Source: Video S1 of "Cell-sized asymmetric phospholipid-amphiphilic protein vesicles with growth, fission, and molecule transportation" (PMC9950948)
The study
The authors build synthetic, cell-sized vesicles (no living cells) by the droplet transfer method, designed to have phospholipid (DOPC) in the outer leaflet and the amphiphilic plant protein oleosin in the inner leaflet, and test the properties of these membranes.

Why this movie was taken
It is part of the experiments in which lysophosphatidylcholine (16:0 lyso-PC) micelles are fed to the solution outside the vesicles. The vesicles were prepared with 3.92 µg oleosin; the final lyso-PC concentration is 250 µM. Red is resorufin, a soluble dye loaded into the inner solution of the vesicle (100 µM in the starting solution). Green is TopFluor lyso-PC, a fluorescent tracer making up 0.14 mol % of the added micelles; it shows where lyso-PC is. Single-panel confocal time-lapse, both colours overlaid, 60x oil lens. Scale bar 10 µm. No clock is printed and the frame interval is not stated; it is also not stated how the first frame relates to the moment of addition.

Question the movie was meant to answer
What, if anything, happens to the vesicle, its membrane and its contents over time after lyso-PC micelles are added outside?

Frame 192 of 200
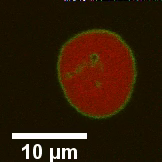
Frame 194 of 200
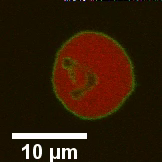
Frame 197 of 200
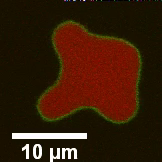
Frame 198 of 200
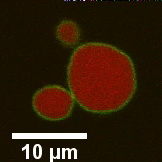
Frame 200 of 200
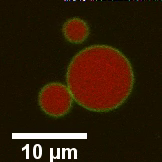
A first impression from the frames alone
One vesicle becomes three dye-filled compartments within a few frames, without evident leakage. Seen in frames: a four-lobed star at 197 becomes a body and two beads at 198 and three taut round compartments by 200, all with similar resorufin brightness. The smallest is separated by a widening gap. This happens without added machinery such as constricting proteins or dynamin. Inference: lipid uptake alone supplies the area and curvature for division-like remodelling, and any neck closure or fission did not open a lasting pore. Complete separation is likely only for the smallest compartment.

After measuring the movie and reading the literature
Fed artificial vesicle splits into three filled compartments
One artificial vesicle fed a soap-like lipid from outside grows four arms and within about two seconds becomes three round compartments that all contain its dye, a result the source paper already shows as a main finding.

What cannot be tested here comes first: there is no z-stack, no bleaching test of the contacts and no movie without lyso-PC. The shape change is seen; its cause is inferred.

In this one vesicle, inward tubes and beads give way to a single dark hole, a four-armed star and, one frame later, a parent with two smaller bodies. Fig. 7B of the source prints the same frames at 425, 427 and 433 s.

All three bodies hold dye: 123.5, 120.8 and 112.2 against a background near 24, with no jump outside. That speaks against a lasting large pore over the last three frames, about six seconds. It says little about slow loss, since the dye fell from 146 to 83 in an unchanged sphere and its calibration is logarithmic.

The small body looks separate: its gap grows from 0.67 to 1.14 um with no tether in plane. The larger one touches the parent. Frame 199 fits closed discs, frame 200 less well, so a wide channel is unlikely and a narrow neck remains possible.

The order repeats in 1 of 3 other movies, S2, the only other one rich in oleosin. The authors plot the same area peak in 7 of 7 such vesicles. S3 and S4 stay round.

Does lipid uptake alone do it? The paper counts 0 of 9 and 0 of 6 without enough oleosin. But by its own plots only about 3 of 9 and 2 of 6 passed the uptake level it gives for shape change, and S3 stops below the level at which S1 shows tubes. S4 passed it and stayed round. So 'lipid alone' is disfavoured on about five vesicles, not excluded; lyso-PC buds oleosin-free membranes elsewhere.

My account is excess membrane on a body that does not swell. In-plane area rises 85% without dye dilution. Summed final volume, 392 um3, matches frame 170 (387) but is 14-16% below frames 1 and 130, so water loss may contribute.

The event, the dye and the oleosin idea are in the source. Division by curvature and retractable inward tubes are in PMC7021675. What is left is the inward-then-outward order in two movies, visible in the figure but not discussed in the passages I read. I score it low.

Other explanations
1. Lipid uptake alone suffices (the first reader's inference): 0.2. For: lyso-PC buds oleosin-free membranes elsewhere; about 10 of 15 controls never reached the stated uptake level. Against: about 5 of 15 did and did not grow or divide, including S4.
2. Fine necks remain, so budding rather than division: 0.5 for the larger body, 0.15 for the small one. For: contact in all three frames; central red of 105 at frame 200. Against: low red at 199 (90); empty growing gap at the small body.
3. Bodies drifted in: below 0.03. Against: they appear where the star's arms were, one frame later.
4. Water loss supplies part of the spare area: 0.25 as a contributor. For: apparent volume 469 to 387 um3 between frames 130 and 170. Against: this spans an in-plane jump and may be a section off the equator.
5. Laser light contributes: 0.1, not testable here. Against: S3 and S4 were imaged too and stayed round.

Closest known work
Nearest: PMC9950948 (source, opened), same event and frames.
PMC7021675 (opened, passages): outside-bound protein curvature closes and cuts necks of giant vesicles without constricting machinery, also in non-axisymmetric shapes; inward tubes as a retractable membrane reservoir. Differs: GFP anchoring, no lipid feeding.
PMC4503622 (opened, passages): micelles of a bulky-head lipid make cell-sized vesicles flatten, elongate and divide; cites Tanaka 2004 for lyso-PC induced fission (Tanaka not opened). Differs: lipid, no oleosin.
PMC10598287 (opened, passages): LPC in the outer leaflet gives leak-free budding. Differs: 20-30 nm daughters of large, not giant, vesicles.
PMC9224789 (review, opened, passages): micelle feeding and division.
PMC6336860 (abstract only): division on phospholipid production.
Left as new: at most the inward-then-outward order with lyso-PC and oleosin.

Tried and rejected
Gap from centres was unreliable because the parent is not round at 198; replaced by edge distance. Automatic segmentation merged parent and touching body; circles fitted instead. Automatic area for S4 failed against its red background, and the green-ring fit fails before frame 166, so S4 shape rests on viewing. Volume growth judged from dye dilution was dropped because red does not fall during deformation and is logarithmic in concentration. My earlier statement that the controls exclude lipid alone was narrowed after opening S19 and S20. The first script failed.

